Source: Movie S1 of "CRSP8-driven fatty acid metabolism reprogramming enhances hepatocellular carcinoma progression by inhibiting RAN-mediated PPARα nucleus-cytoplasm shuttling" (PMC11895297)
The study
The authors change the level of CRSP8, a subunit of the Mediator transcription complex, in human hepatocellular carcinoma cells and test what this does to lipid droplets, autophagy and fatty acid use.

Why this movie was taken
It is part of a pulse-chase experiment following a fluorescent fatty acid in live cells, most likely SNU-449. Cells were given BODIPY-palmitate (BODIPY FL-C16, green) overnight, then chased without it (12 h in the methods, 24 h in the figure legend). Mitochondria were labelled with MitoTracker deep red for 30 min before imaging (shown red). Blue appears to be a nuclear stain; the dye is not stated. Imaging is super-resolution structured illumination (HIS-SIM). The first frame shows a wider view and the last a close-up. The printed counter has no unit (0 and 175 in the frames seen); there is no scale bar. The file does not say whether the cell is control or CRSP8 knockdown.

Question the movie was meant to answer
Where is the fluorescent fatty acid relative to the mitochondria over time, and what shape are the mitochondria?

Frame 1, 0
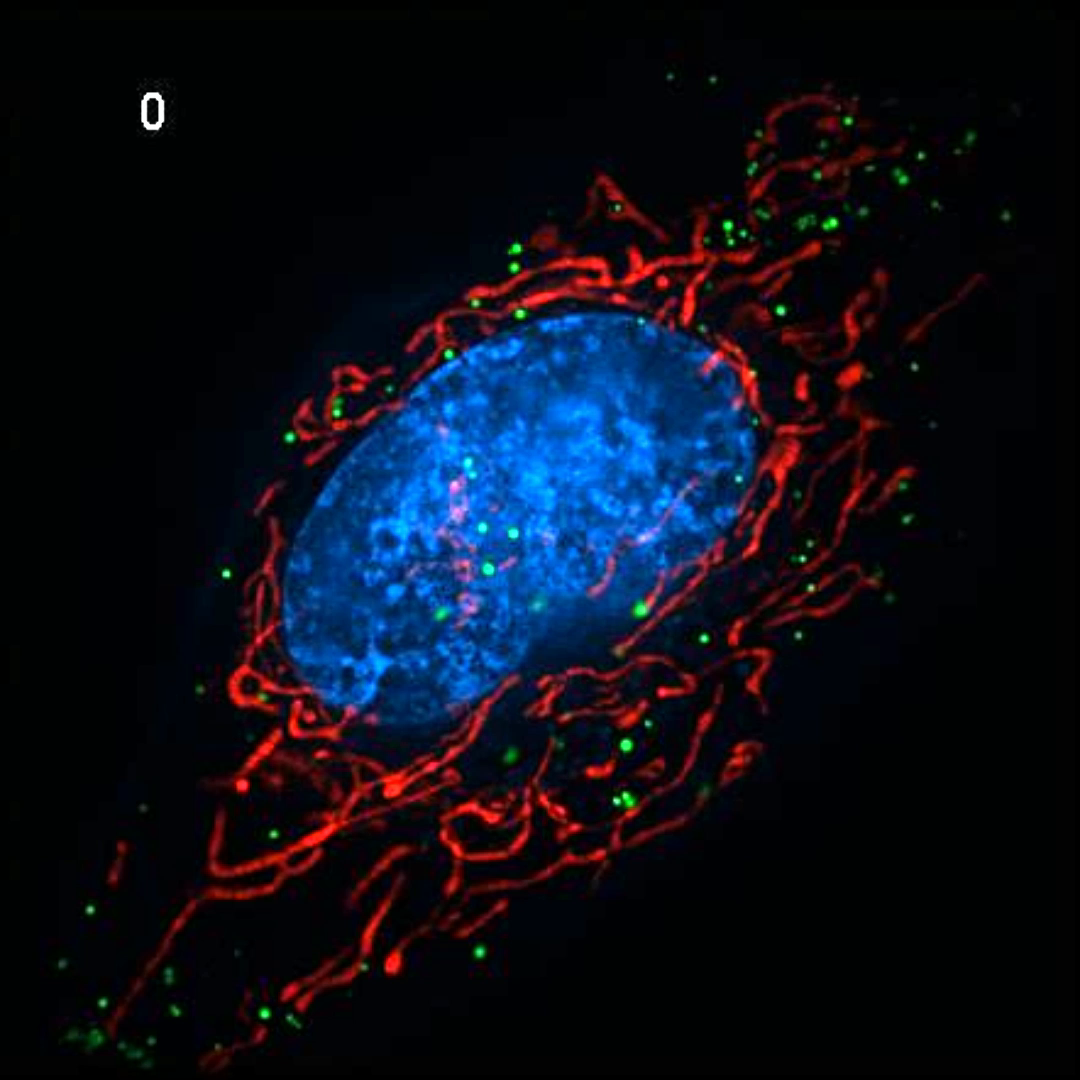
This liver cancer cell took up BODIPY-palmitate overnight and was then chased without it, so the label shows where stored fatty acid goes. Normally, palmitate is activated to acyl-CoA, esterified at the ER and packed into lipid droplets. Lipases, or autophagy delivering droplets to lysosomes, free it again, and mitochondria import it through CPT1 for β-oxidation. The study asks whether CRSP8 alters this route; whether this cell is control or knockdown is not given.

At the start, most of the label is still in discrete puncta, probably small lipid droplets, although without a droplet or lysosome marker some could be lysosomes. They are scattered through the cytoplasm and gather toward both ends of the elongated cell. A few sit against mitochondria near the nuclear edge, but many lie apart, and the mitochondrial tubules carry no obvious BODIPY signal. Little fatty acid is therefore visibly held in mitochondria, though the fluorophore reports location, not oxidation.

The mitochondria are mostly long, sometimes branched tubules, with a few short pieces and loops, so the network is not broadly fragmented. In starved fibroblasts, fused networks help distribute fatty acids. The intact, uncondensed nucleus indicates interphase; puncta and tubules overlapping it probably lie above or below.

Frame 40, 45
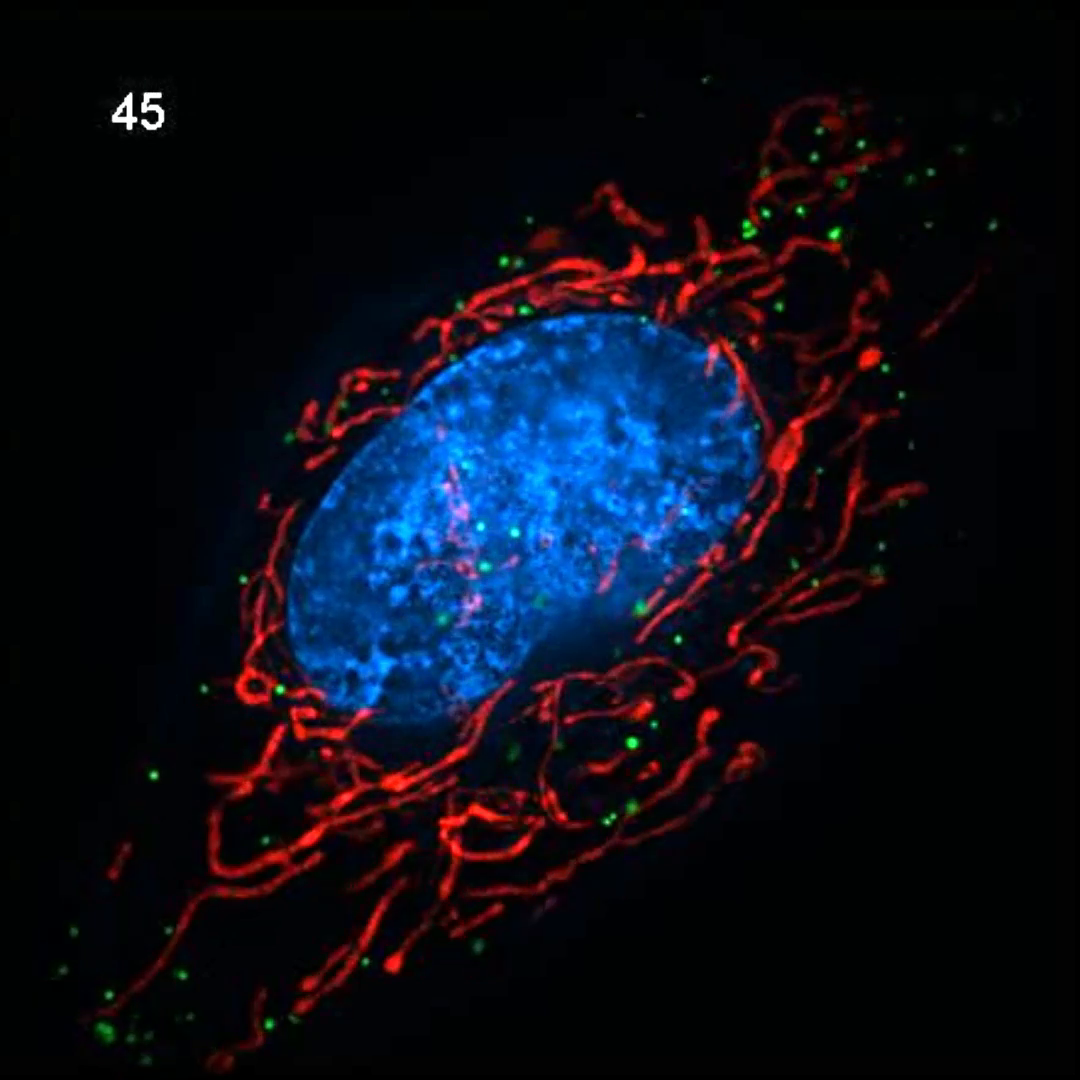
The mitochondria are remodelling while the fatty acid label stays mostly in separate puncta. Beside the nucleus, a swollen mitochondrion gains a partner: by about clock 20 a continuous tubule runs from it to a bulb-shaped mitochondrion that had been isolated farther out. The tubule thins after 35 but can still be traced at 45, with a short side branch now beside it. Mitofusin- and OPA1-driven fusion would produce this, but end-to-end contact or a tubule moving into the focal plane could look the same, since no matrix mixing was measured. The mitochondrion along that nuclear edge also straightens, probably pulled by motors or cytoskeletal tension. Elsewhere the network remains largely tubular.

Some BODIPY puncta shift and regroup, notably in the cluster toward one end of the cell, while those overlapping the nucleus hardly move. This suggests some are carried and others tethered or confined. Visible label falls by up to about 40% while MitoTracker stays equally bright and sharp, so a general focus shift is unlikely; bleaching or lipid turnover remain. No sustained BODIPY signal appears along the tubules, so transfer into mitochondria is still not visible.

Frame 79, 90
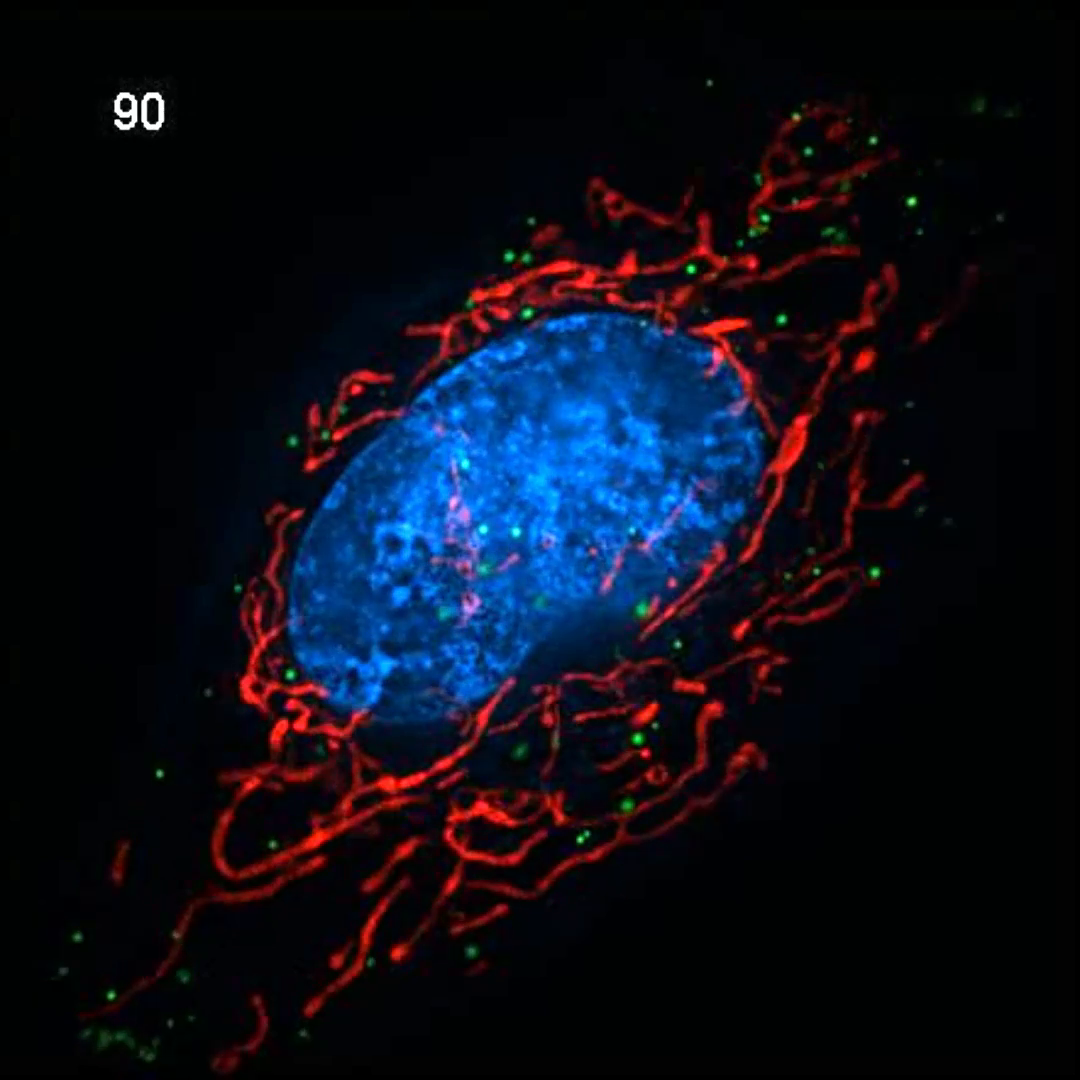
The mitochondrial network keeps exchanging partners. The tubule from the swollen mitochondrion beside the nucleus no longer has a clear link to the bulb-shaped one by about clock 60; its side branch instead lengthens and from about 65-70 appears continuous with a looped neighbour farther out. This fits fission on one side and fusion on the other, but as before, contact or overlap is possible. At the same nuclear edge, a dim arched mitochondrion becomes a short bright rod by 55 and later reaches the end of the tubule there; it probably tilted or contracted into the focal plane. At the opposite end of the nucleus, a hooked tubule gives way around 60 to a straighter line and a short separate piece, possibly by DRP1-driven fission, but by 90 the two touch again. The network stays mainly tubular.

BODIPY-palmitate remains in puncta. At the cell's lower tip, a compact cluster spreads into smaller, dimmer spots, suggesting dispersal more than loss, while puncta over the nucleus remain confined. One punctum now lies beside mitochondria above the nucleus, but proximity does not show transfer, and the tubules still carry no clear BODIPY signal.

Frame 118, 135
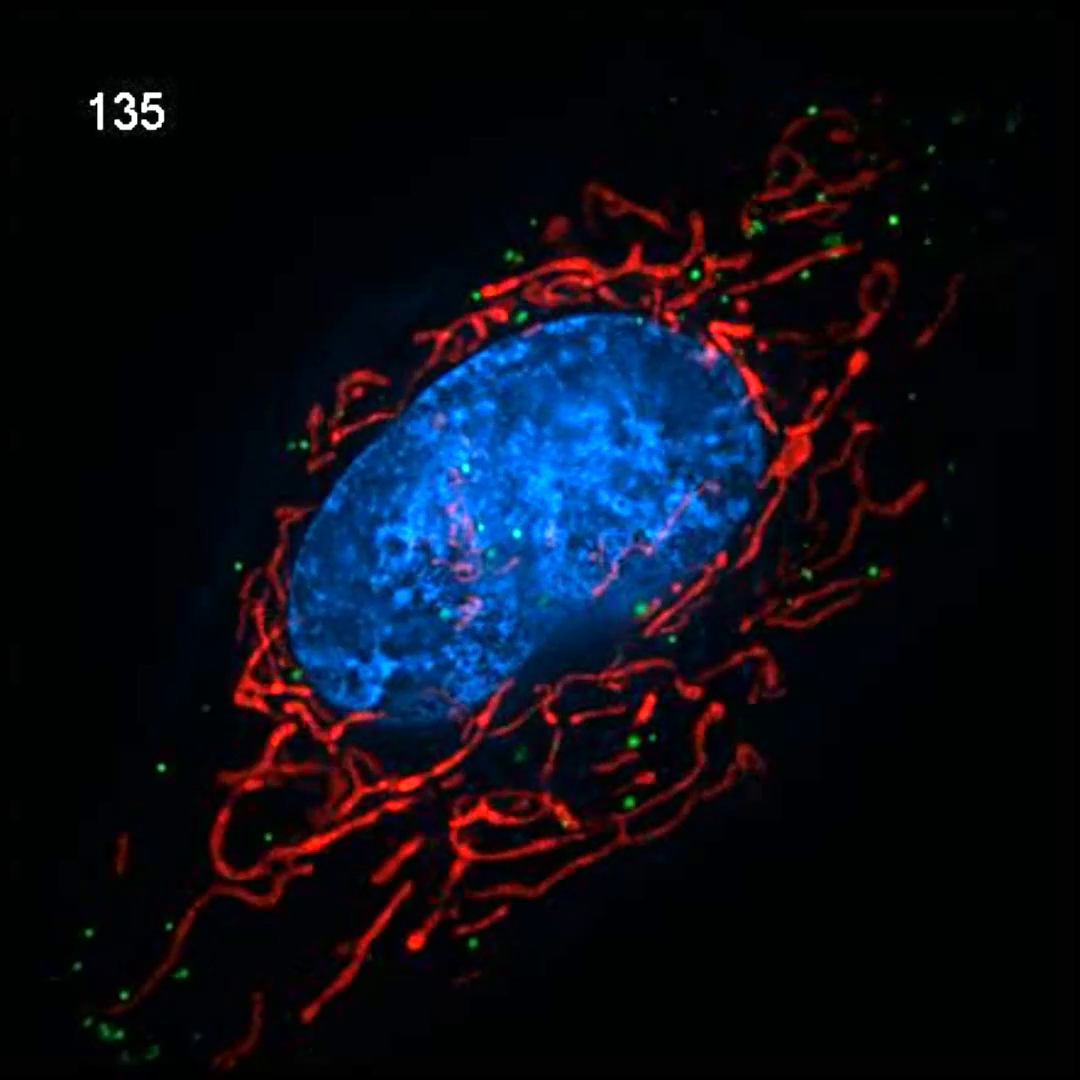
The mitochondrial network now shows a junction being undone as well as made. The tubule from the swollen mitochondrion beside the nucleus loses its apparent link to the looped neighbour by about clock 110. By 125-130 it again runs to the bulb-shaped mitochondrion, its partner around 20-30, so the tubule has left one neighbour and returned to another. DRP1 fission followed by new fusion, or brief kiss-and-run contacts, would fit, as would tubules sliding apart or out of focus. The swollen body becomes rounder. Farther along that nuclear edge, the short mitochondrion bunches with the tubule end into a thick knot around 120, which opens into a fork by 135; folding explains this as well as fusion does. Below the nucleus, the free arm of a curved mitochondrion starts to lengthen after 125.

One BODIPY punctum moves away from the nucleus by about 110, then stays beside a mitochondrial tubule, probably motor-driven transport followed by tethering. Below the nucleus, a close pair of puncta comes to overlap a mitochondrion from 130. Neither shows transfer: label still does not spread along mitochondria.

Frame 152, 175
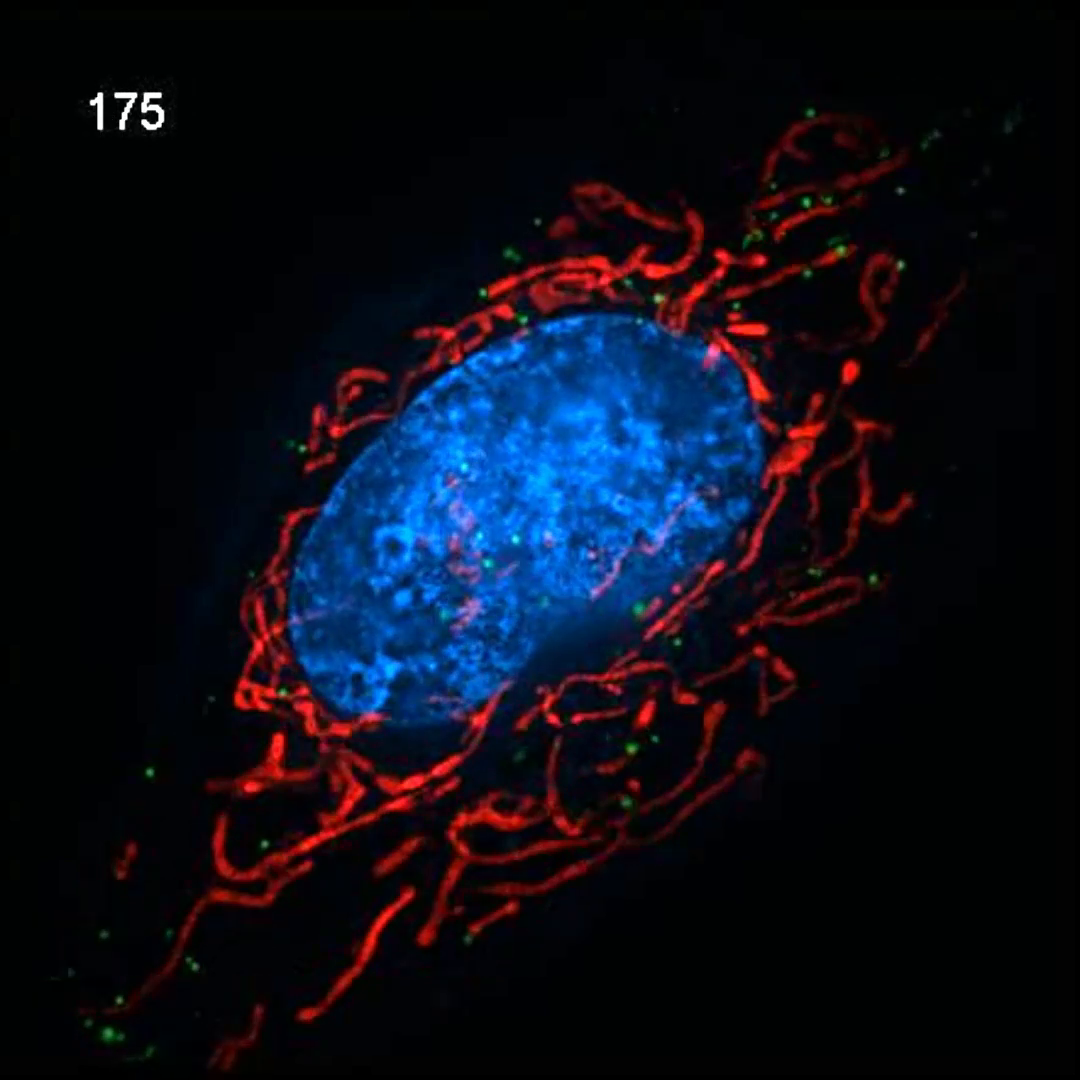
The mitochondrial network keeps exchanging connections without moving toward fragmentation. Below the nucleus, the free arm of the curved mitochondrion extends until it meets a branched junction by about clock 150; a motor drawing it along a microtubule would fit. Above it, a thin tubule that had stopped short of the mitochondrion below it becomes continuous with it again by 165-175, as at the start of the movie, while the rim of the adjoining loop dims. Because this junction has been seen before, refocusing explains it as well as fusion. At the end of the cell where the large arc lies, its upper arm thins to a faint neck from about 155. Beside the nucleus, the link between the bulb-shaped and swollen mitochondria fades to a faint strand by 175, and around 145-165 a neighbour's arm meets that link; fission or a shift out of focus could explain the fading.

The paired BODIPY-palmitate puncta overlap a mitochondrion until 145, stand beside it at 150-155, then are no longer distinct, leaving no labelled stretch of tubule. That favours brief contact over visible transfer, although release and dilution cannot be excluded. Visible label has fallen to roughly a third of its start or less, although mitochondria stay sharp, so bleaching or turnover is likelier than focus. Most of it still lies outside mitochondria.

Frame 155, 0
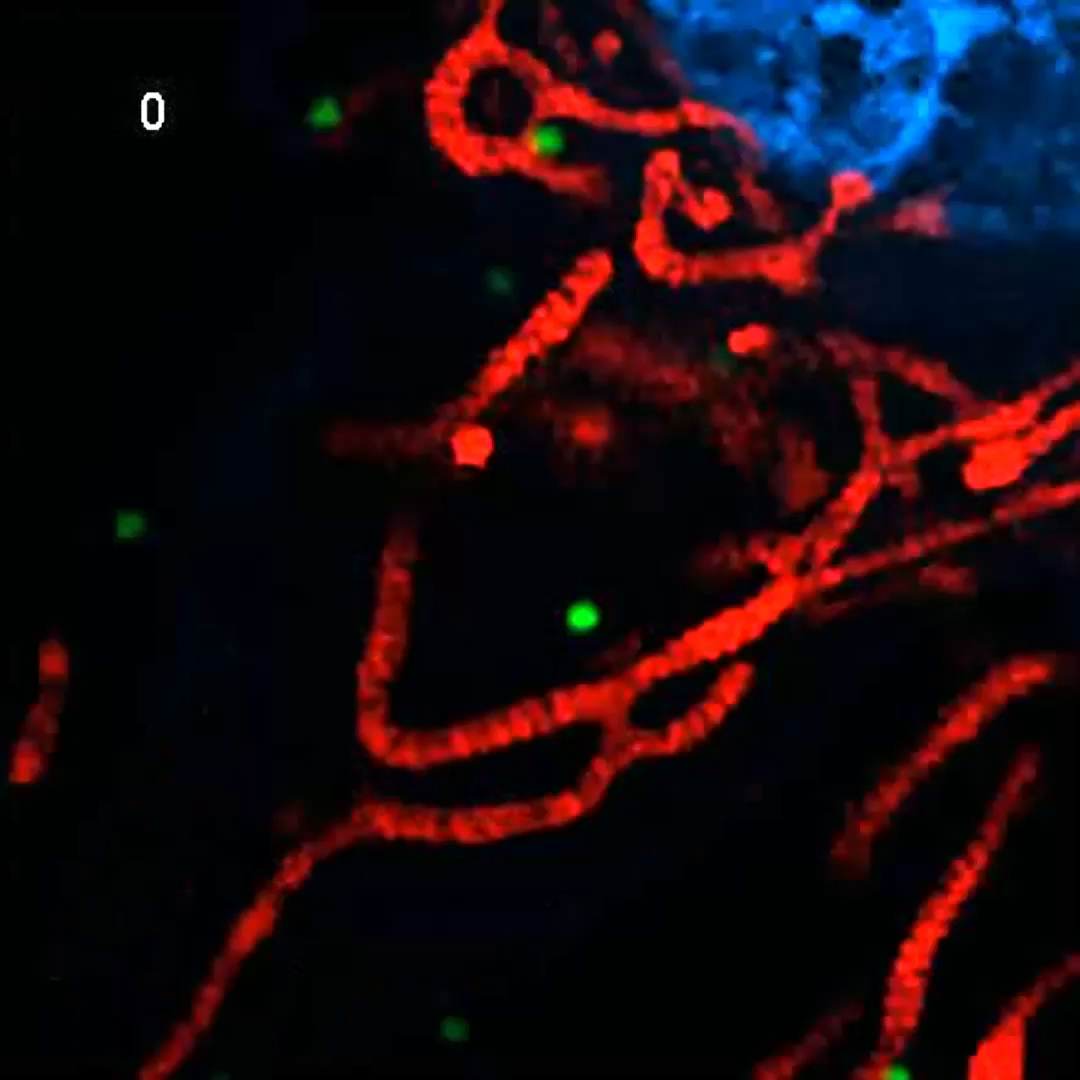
The clock has restarted, so the difference from 175 is not a response by the cell: the same mitochondria, in the same shapes, are present in the first view, so this replays the same interval, enlarged around the mitochondria at one end of the nucleus.

At this scale, the mitochondria show fine crosswise bands along several tubules. MitoTracker deep red accumulates with the inner-membrane potential, so the bands are probably stacked cristae, which live structured illumination resolves in other cells (PMC7603527), although SIM reconstruction can exaggerate periodic texture. Orderly cristae would fit intact inner membranes, where the respiratory chain uses electrons from β-oxidation, but the bands do not measure respiration. A short bridge joins a bent tubule to its neighbour, supporting a branched network. Near the nucleus, one mitochondrion forms a ring, which could be a true loop or a section through a cup.

The BODIPY-palmitate puncta remain discrete. The brightest lies in the bend of the tubule without touching it, while another abuts the ring, where exchange is possible but not shown. The tubules themselves carry no visible label.

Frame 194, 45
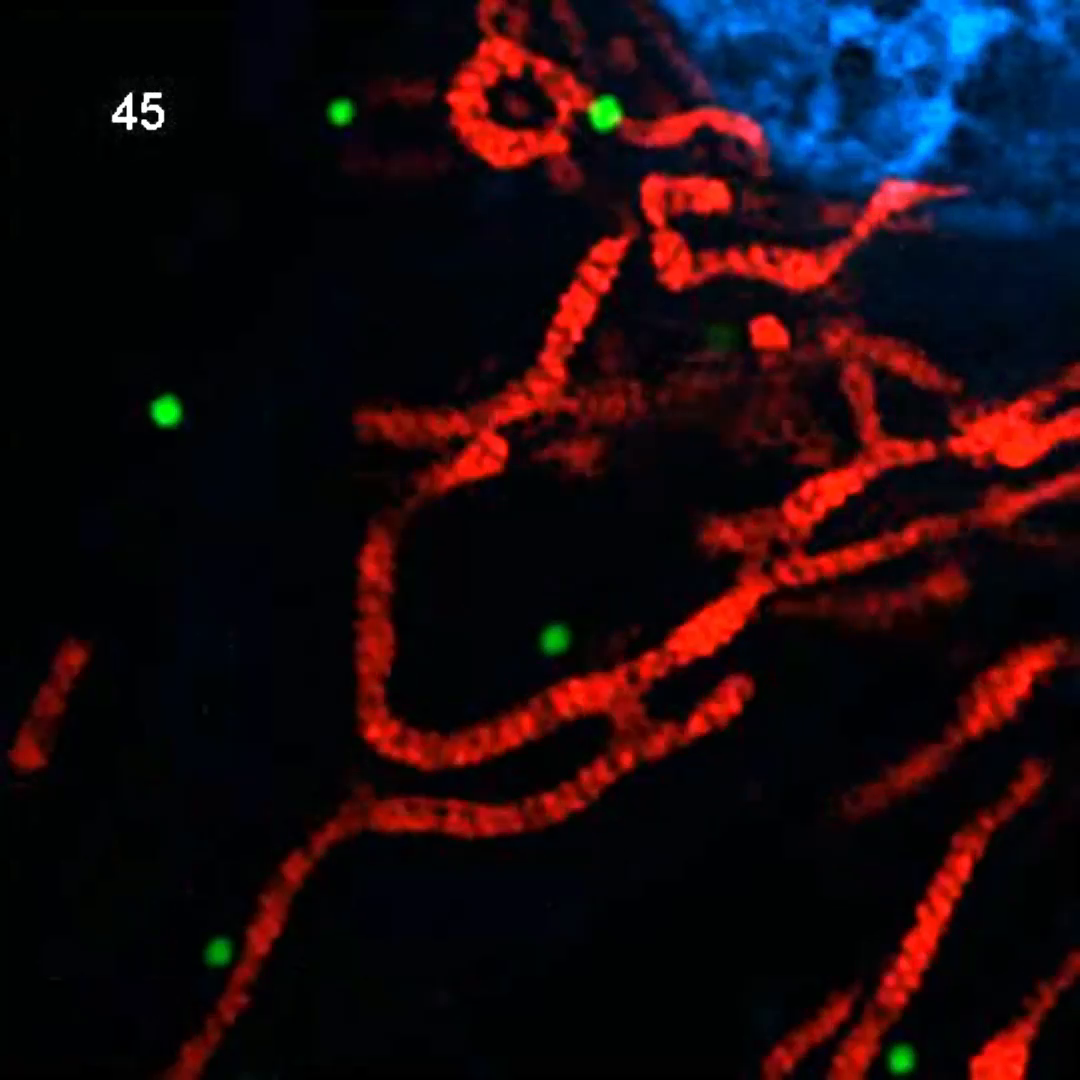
The mitochondria near this end of the nucleus are making one connection and losing another. A small rounded mitochondrion elongates from about clock 20, and by 45 it almost spans the gap between the banded tubule and the upper end of the bent one. This fits alignment before end-to-end fusion, though mixing is unproven. The ring, continuous at first with an arm toward the nucleus, thins at that junction by 20 and shows a clear gap from 25-30 to 45, suggesting fission or a shift in focus. A thin strand near the nucleus shows only around 30, too briefly to count as a stable link.

The BODIPY-palmitate punctum at the ring overlaps its wall around 15, where both labels are visible together, then sits in the new gap from 25 to 45, where MitoTracker is absent. The punctum is therefore unlikely to be hiding an intact join. Lysosomes are recruited to mitochondrial division sites in other cells (PMC8429648), but this punctum's identity and role are unknown. Farther out, another punctum shifts abruptly between 20 and 30, then pauses, resembling a motor-driven run. Some puncta brighten as the one in the bend dims, so focus probably explains part of the intensity change. The tubules stay unlabelled.

